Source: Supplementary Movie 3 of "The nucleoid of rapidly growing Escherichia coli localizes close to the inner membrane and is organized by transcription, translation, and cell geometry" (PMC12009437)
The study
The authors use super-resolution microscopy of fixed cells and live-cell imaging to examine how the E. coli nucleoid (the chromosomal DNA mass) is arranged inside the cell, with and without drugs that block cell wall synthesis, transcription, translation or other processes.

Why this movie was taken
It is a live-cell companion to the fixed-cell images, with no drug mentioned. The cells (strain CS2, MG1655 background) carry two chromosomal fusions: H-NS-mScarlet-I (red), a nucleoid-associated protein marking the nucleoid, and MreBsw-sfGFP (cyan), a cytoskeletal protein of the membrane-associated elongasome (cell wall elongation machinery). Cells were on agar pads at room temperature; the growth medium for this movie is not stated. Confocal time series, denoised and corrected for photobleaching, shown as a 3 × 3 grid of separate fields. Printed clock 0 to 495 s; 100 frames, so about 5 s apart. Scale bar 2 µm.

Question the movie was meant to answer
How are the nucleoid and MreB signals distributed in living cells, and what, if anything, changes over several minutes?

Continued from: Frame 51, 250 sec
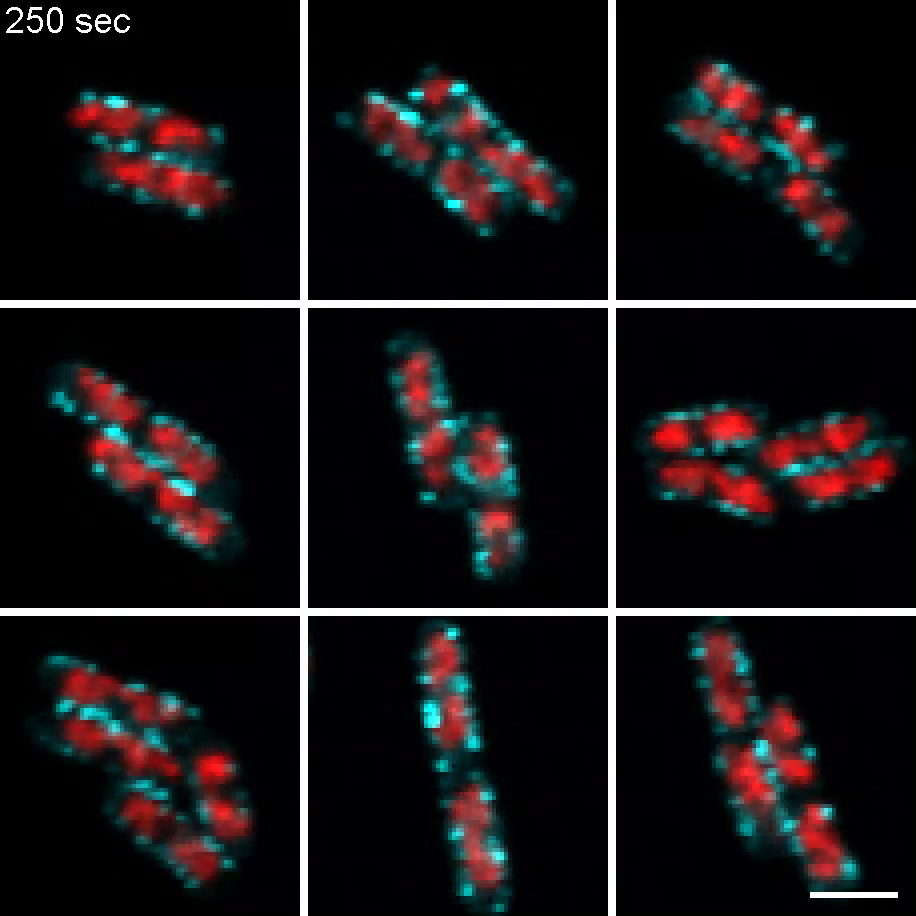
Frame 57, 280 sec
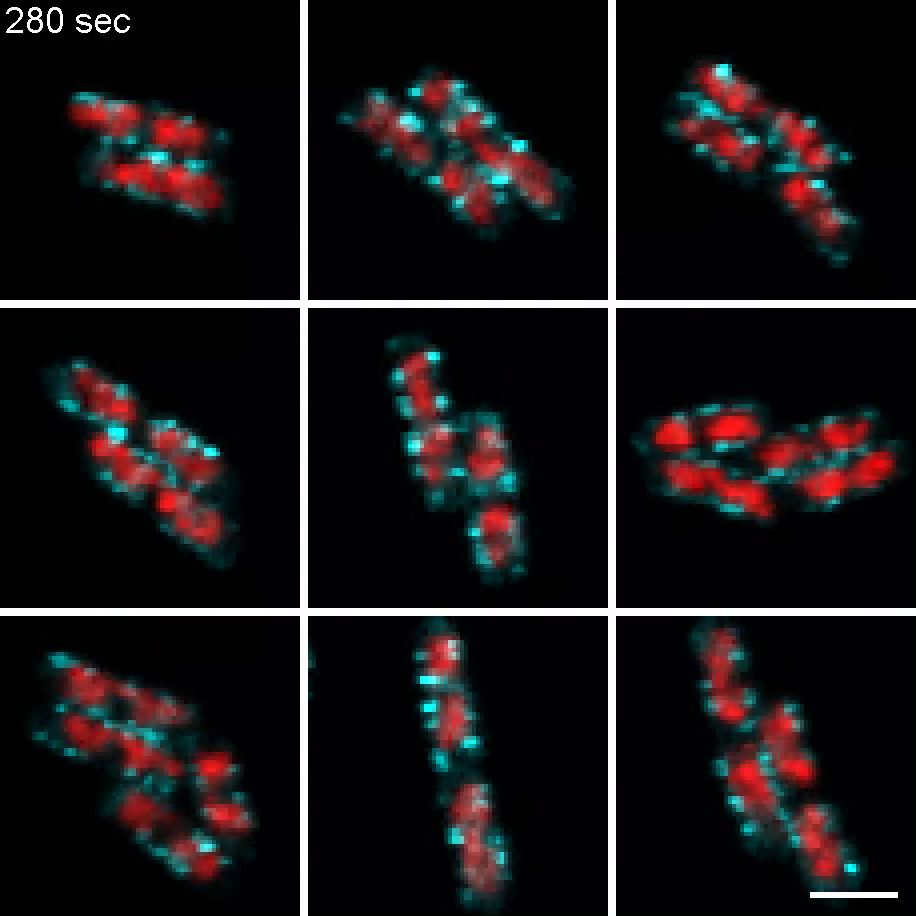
MreB breaks up a large local concentration while the elongasome pattern renews around it. In the upper cell of the bottom middle field, the broad side-wall patch stays strong to about 260 s. By 265 s a second patch stands beside the gap between nucleoid lobes, and by 280 s the original is smaller. This supports several filaments at the earlier site. The second probably came from filaments arriving around the circumference or assembling there, since no patch is seen sliding between the two. The nucleoid-poor lower end keeps its MreB throughout.

In the upper central-field cell, separate patches strengthen on both side walls by about 270-280 s, so the wall vacated earlier is reoccupied. Between the side-by-side cells of the left middle-row field, the lower patch is lost while the upper one persists, again showing independent turnover.

H-NS keeps its territories. A patch beside an interlobe gap is not evidence of coupling, because that gap was already there at 250 s.

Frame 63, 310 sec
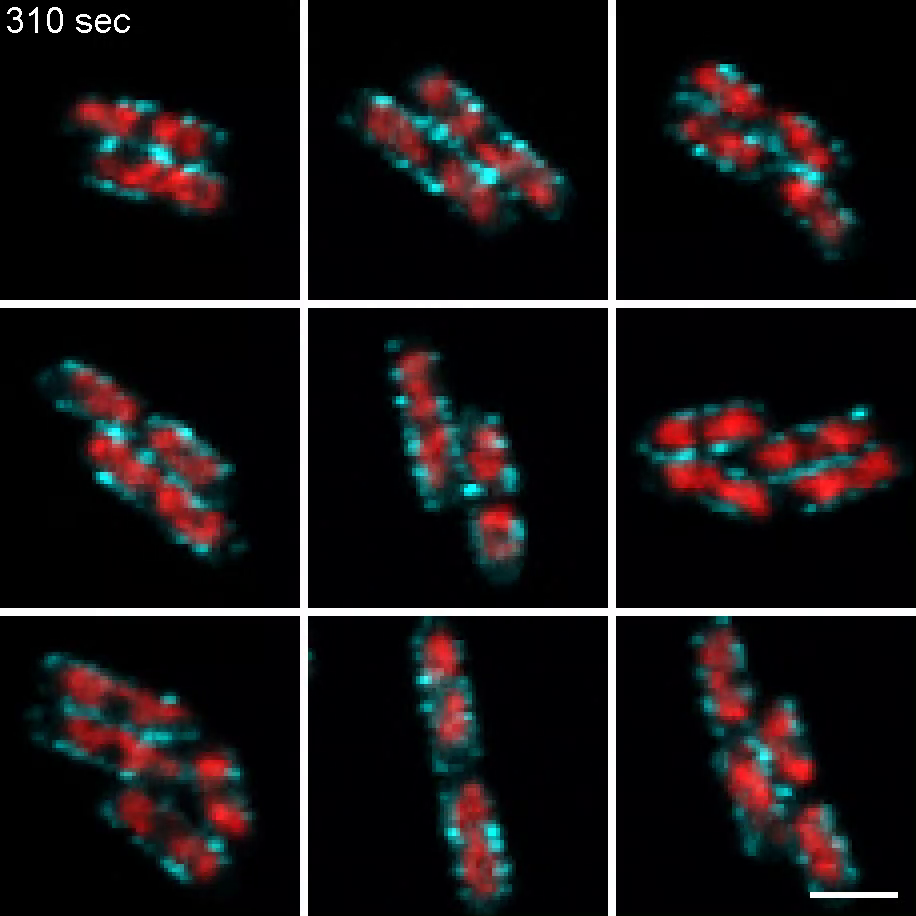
MreB clears one set of envelope sites and reoccupies others, so the population keeps turning over at a roughly steady level. In the upper cell of the bottom middle field, the broad side-wall patch and the long-lived one at the nucleoid-poor lower end give way to weaker signal by 310 s. The patch beside the interlobe gap dims only slightly and remains the brightest on its wall, while strong MreB flanks the nucleoid of the cell below. In the central field, a compact patch returns near the lower end of the right-hand cell, which had lost one by 250 s. Such returns probably reflect new filaments arriving or assembling rather than a fixed site, though local envelope features could favour reuse. Between the paired cells of the top left field, one patch persists while its neighbour strengthens from about 285 s and is weaker by 310 s.

H-NS keeps its territories, and the gaps that had opened in the left middle-row and bottom middle fields stay open. The lasting patch beside one of them could mark favoured midcell growth, but it lies on one wall only and does not show that MreB maintains the gap.

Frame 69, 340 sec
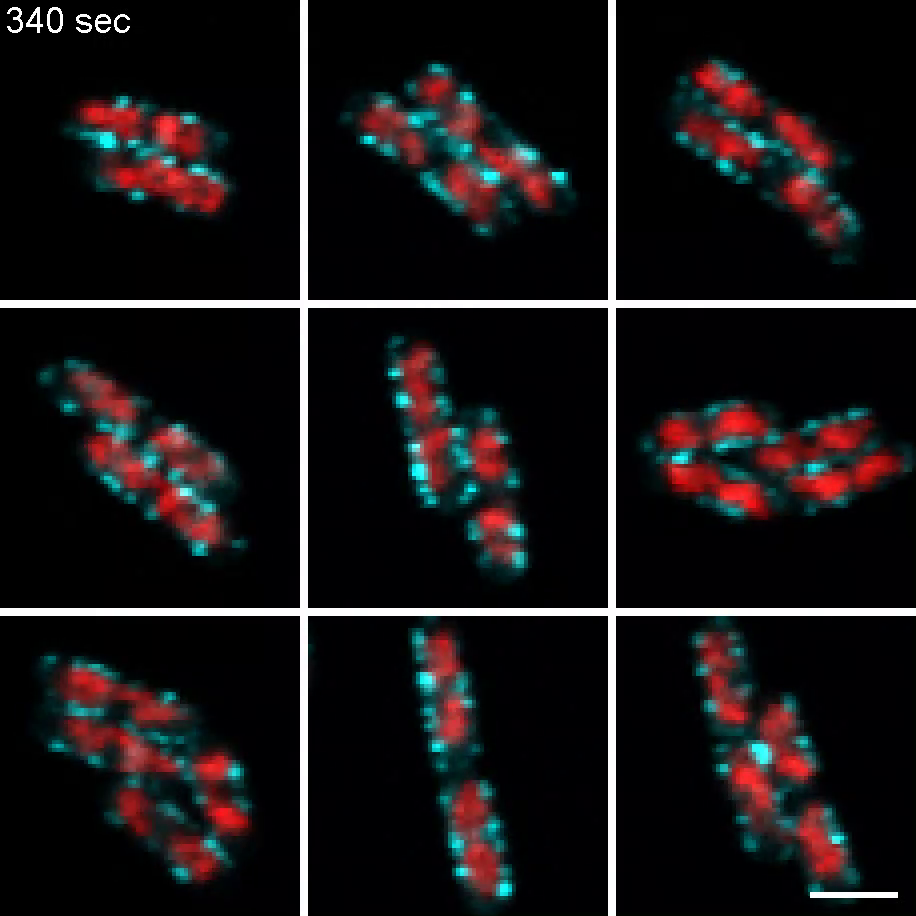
MreB concentrates into strong clusters at some envelope sites while others empty, so turnover continues without the overall signal visibly collapsing or spreading. Between the side-by-side cells of the bottom right field, MreB builds from about 315 s into a large patch still present at 340 s. This contact zone lost its earlier patches by 140 s, so it can be refilled, probably by several filaments on two adjacent membranes.

In the central field, the outer side wall of the left-hand cell of the touching pair gains a strong patch by about 330 s that remains to 340 s. In the lowest cell, MreB haze overlapping the nucleoid gives way to discrete side-wall patches. That again fits circumferential movement from membrane above or below the DNA, although assembly in place or a focus change could contribute. In the upper bottom-middle cell, the patch beside the interlobe gap brightens again by about 335 s.

H-NS keeps its territories. The strong patches flanking the lower bottom-middle nucleoid weaken and others appear nearer its lower end, yet that nucleoid stays in place.

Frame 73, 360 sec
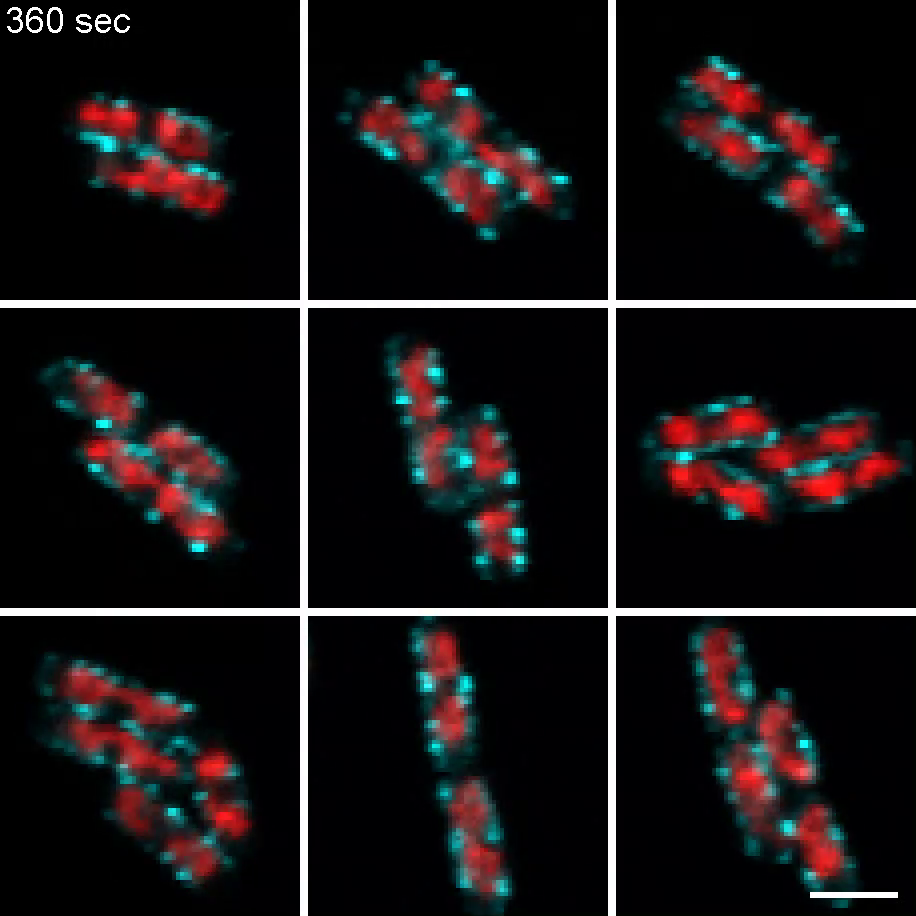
MreB disperses from two of its strongest concentrations at different rates while new patches form elsewhere. Between the side-by-side cells of the bottom right field, the large cluster shrinks by 350-355 s and is largely gone by 360 s, as expected if several filaments leave or disassemble in succession. In the left-hand cell of the central-field pair, the strong side-wall patch lasts to 355 s, then disappears within one 5 s step as MreB haze over the adjacent nucleoid increases. At known speeds a filament moves less than 0.1 µm in 5 s, so circumferential travel alone would have to act at the edge of the section; local tilt or disassembly is as likely.

In the upper bottom-middle cell, MreB builds opposite the patch already beside the interlobe gap from about 350 s, so by 360 s the two flank it. This could be early midcell elongation activity or chance; without a division marker, it is not evidence of a ring.

H-NS keeps its territories, including around the sites that lose MreB.

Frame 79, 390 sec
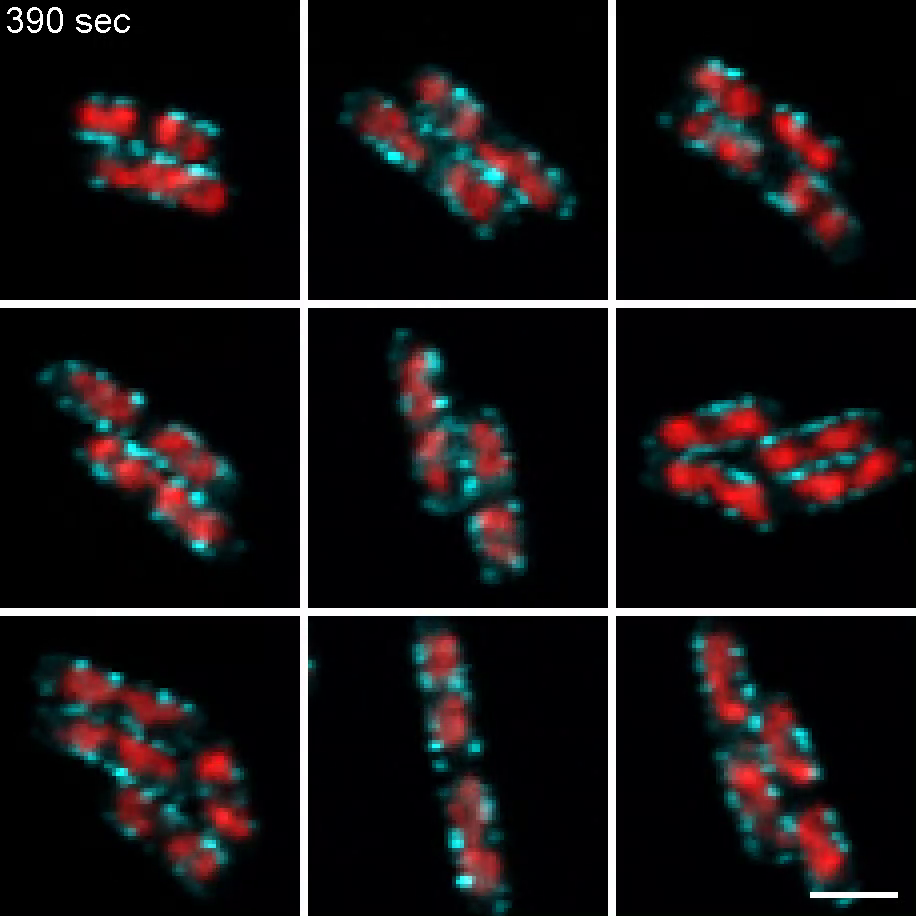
MreB loses its strong paired patches beside the interlobe gap of the upper bottom-middle cell, yet the elongasome does not leave that region. The patches are strong at 365 s and uneven by 370-375 s. By 380 s weaker MreB spreads across the gap, probably on membrane above or below it, and it remains on both sides at 390 s. Continued exchange among several filaments would explain this, and still gives no evidence of a stable midcell ring. Small patches also return at this cell's nucleoid-poor lower end.

In the lowest central-field cell, MreB largely vacates one side wall by 375 s as a patch strengthens on the opposite wall, probably different filaments entering and leaving the section. In the right middle-row field, the patch between the left-hand cells lasts to 370 s, then fades by 375 s.

Nucleoids change slowly and not all in one direction. The gap between lobes deepens in the lower right cell of the right middle-row field and in the lower of the two side-by-side cells in the bottom left field, as in continuing segregation. In the lower cell of the top left field the lobes instead merge into one mass, so gaps can also close.

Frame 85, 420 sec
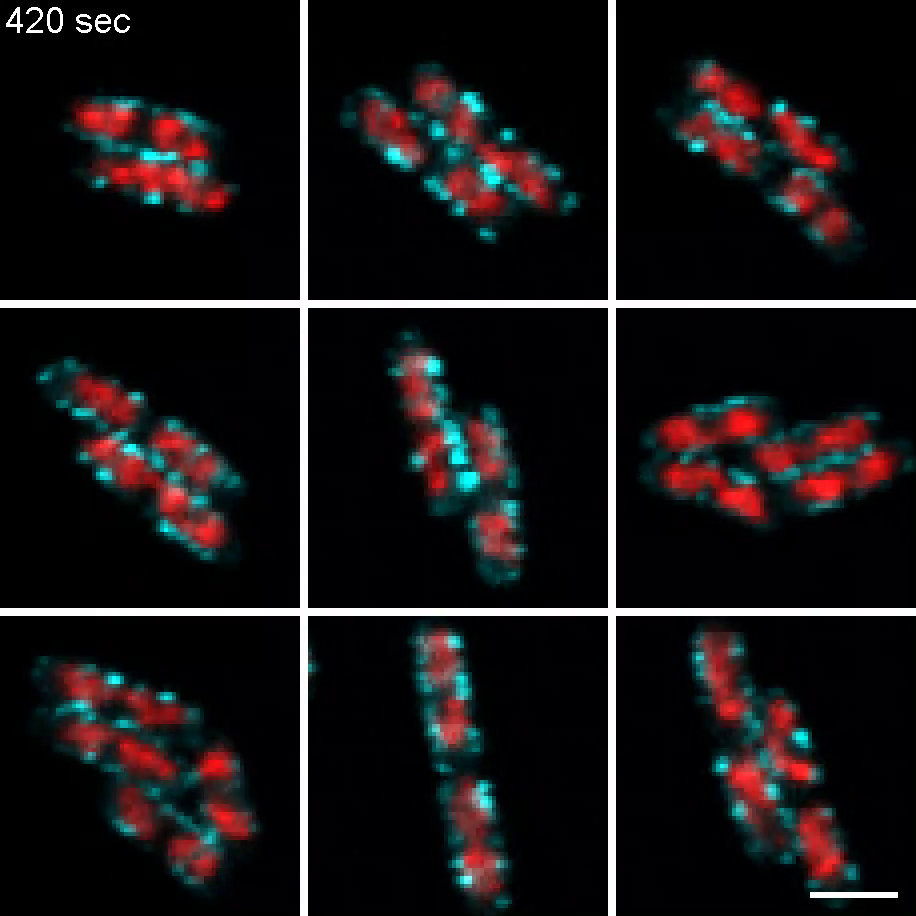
MreB concentrates at the contact between the two central-field cells, where diffuse signal at 390 s becomes stronger from about 400-405 s and forms a row of bright patches by 410-420 s. Over the same period, MreB haze over the left-hand cell's upper nucleoid lobe thins. Filaments moving around the circumference onto the facing side wall would explain both changes. The neighbouring cell probably contributes too, and assembly or a slight tilt remains possible. The row's separate patches again favour several short filaments over one lengthwise filament. The upper cell's side-wall patch lasts throughout, so turnover stays local.

In the top left field, the patch toward one end of the cell contact fades after about 405 s, and by 420 s MreB forms a short band nearer its middle; no sliding between the two is resolved. In the lower bottom-middle cell, MreB shifts from mainly one side wall to the other beside the upper lobe.

H-NS keeps its territories, and even the dense MreB row does not visibly displace the nucleoids beside it.

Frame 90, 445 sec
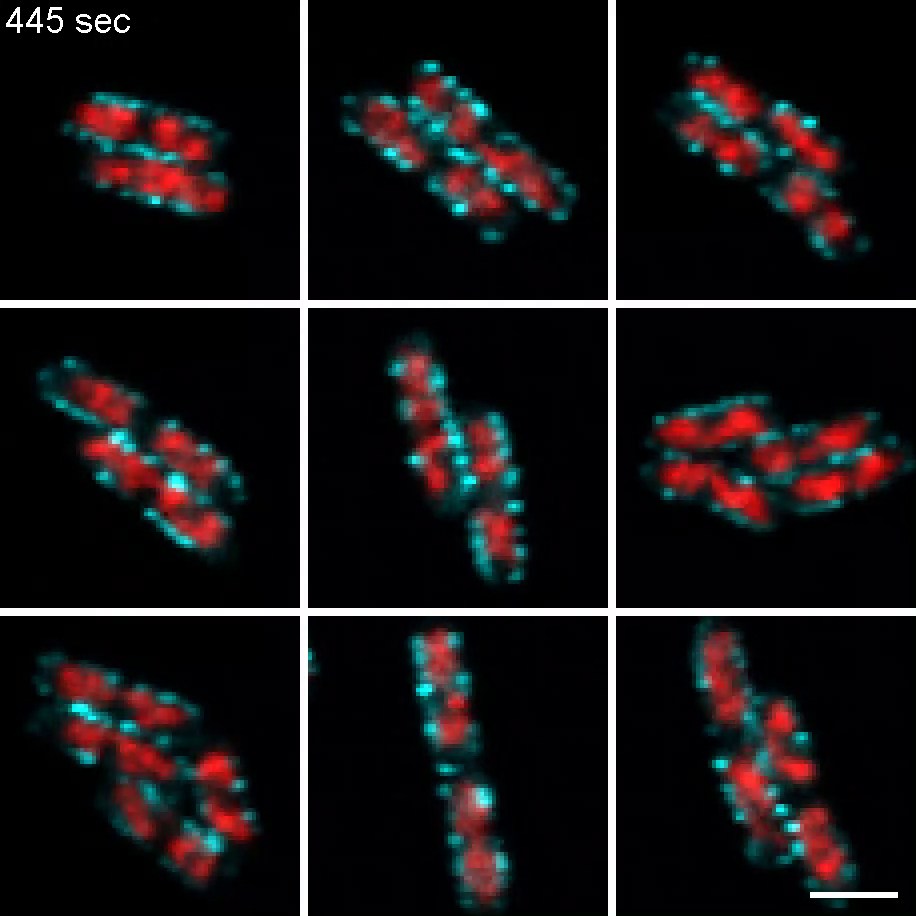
MreB disperses from the contact between the two central-field cells. The dense row stays strong to about 430 s, then thins from 435 s into smaller, separate patches. In the right-hand cell, the haze over the nucleoid also clears as patches appear along its outer wall, so filaments may be redistributing around the circumference rather than being lost. Haze over nucleoids falls in most fields over the same interval, however, so a slight focus change probably accounts for part of the clearing. In the upper cell, the long-lived side-wall patch weakens by about 430-435 s, and the opposite wall brightens by 440 s. That interval is probably too short for one filament to cross half the circumference, so different filaments are likelier.

In the left middle-row field, MreB forms a band along the outer wall of the lowest cell, and a bright patch builds over its upper nucleoid lobe by 440-445 s. This overlap probably reflects membrane above or below the DNA.

H-NS keeps its territories, including beside the dispersing row, so neither gathering nor loss of MreB visibly repositions the nucleoids.

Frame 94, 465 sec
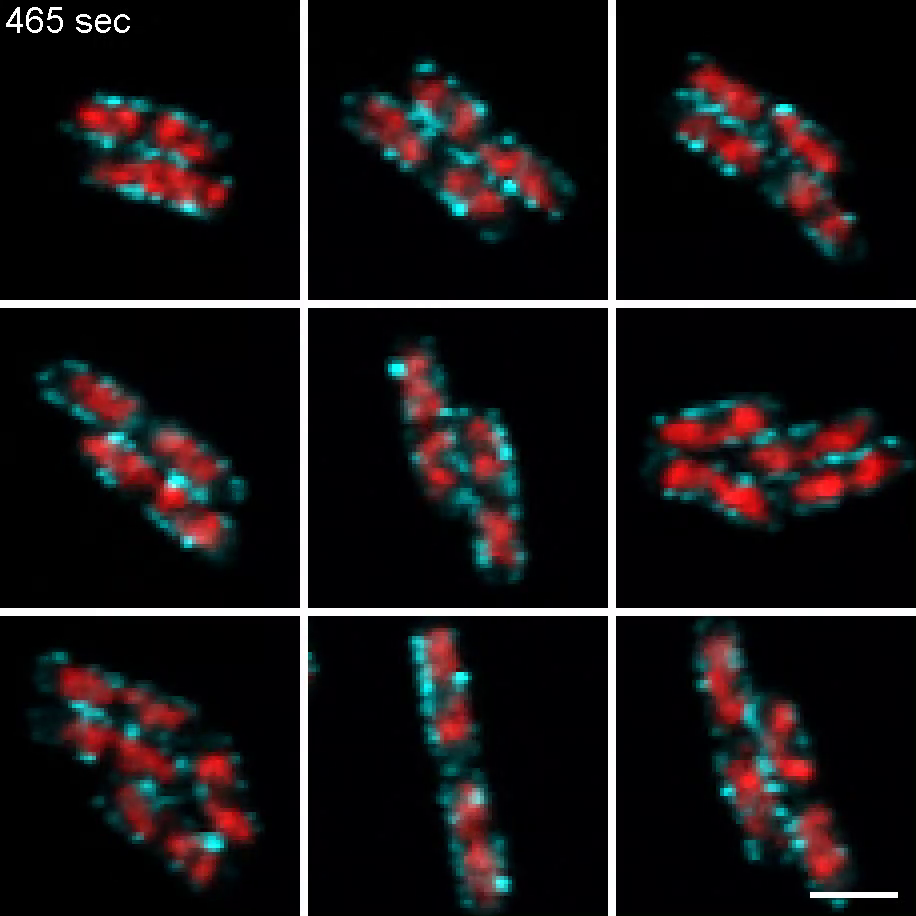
MreB concentrates on one wall of the upper central-field cell while thinning on the other. Near the cell's outer end, a patch strengthens from 450 s, is strong by 455-460 s and persists to 465 s, as signal on the opposite wall weakens. Different filaments arriving around the circumference or assembling there would explain this better than one filament crossing over. At the nearby two-cell contact, the former row falls to weak, scattered signal, while MreB builds along the right-hand cell's outer wall, extending the redistribution seen earlier.

In the upper bottom-middle cell, MreB lines one side wall as a long series of patches from about 455 s, probably several filaments side by side. In the lowest left middle-row cell, the outer-wall band breaks up, yet the patch over its upper nucleoid lobe persists, so neighbouring membrane regions still turn over independently.

H-NS keeps its overall territories, with only small changes within lobes, so the nucleoids do not visibly follow MreB's shift between walls.

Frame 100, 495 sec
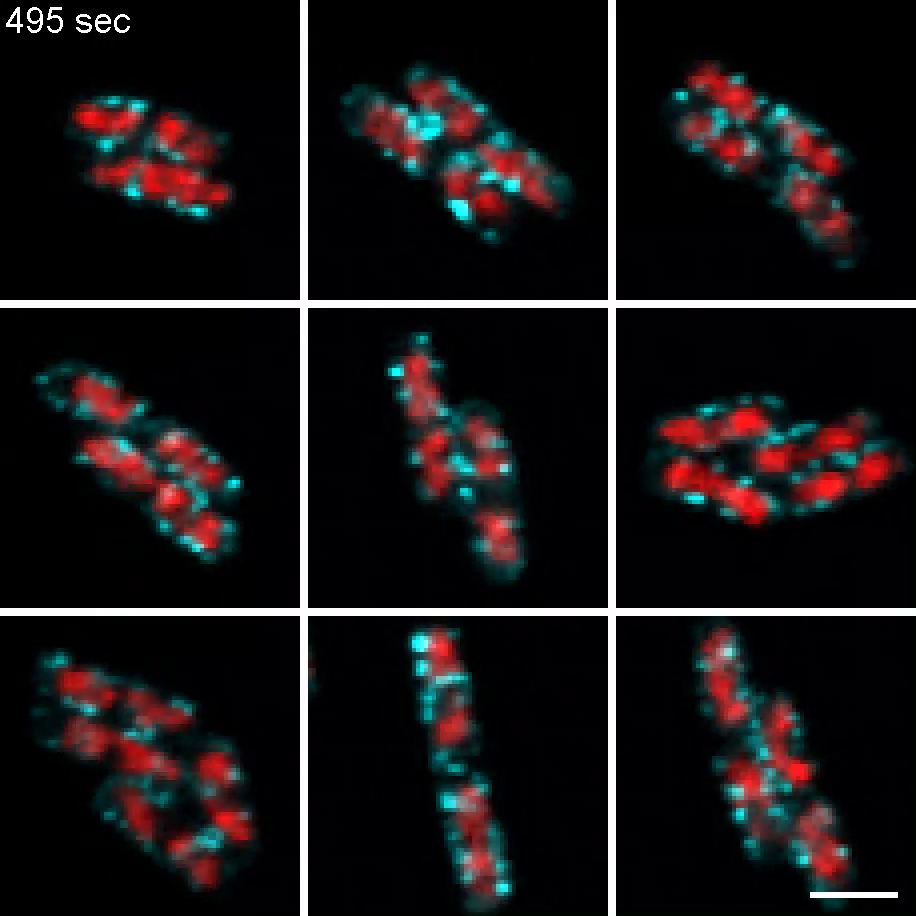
MreB ends the movie still exchanging among envelope sites. In the central field, the right-hand cell's outer-wall signal thins from about 475 s as haze appears over its nucleoid, then patches strengthen at the two-cell contact by 495 s; haze rises in most fields from about 470 s, so focus contributes. In the top middle field, MreB builds over about 15-20 s into a large cluster on the lower cell's outer wall and another between the upper pair, probably several filaments each. The patch series in the upper bottom-middle cell breaks up, leaving strong MreB near its outer end and a weaker band across the interlobe gap, not evidence of a stable division ring.

Over the whole movie, MreB at a wall site loses half its correlation in about 25 s and all of it by 55-60 s, then tends to appear at the same level over the cell centre at about 40-45 s and on the opposite wall at about 90-95 s. That is a half turn at roughly 14 nm/s, matching circumferential motion measured elsewhere [PMC7719821].

H-NS territories persist, but the nucleoids are not static: gaps between lobes have deepened in 11 of 15 cells, probably slow segregation. MreB changes at a wall do not predict H-NS changes beside it, though slower or indirect coupling remains possible.

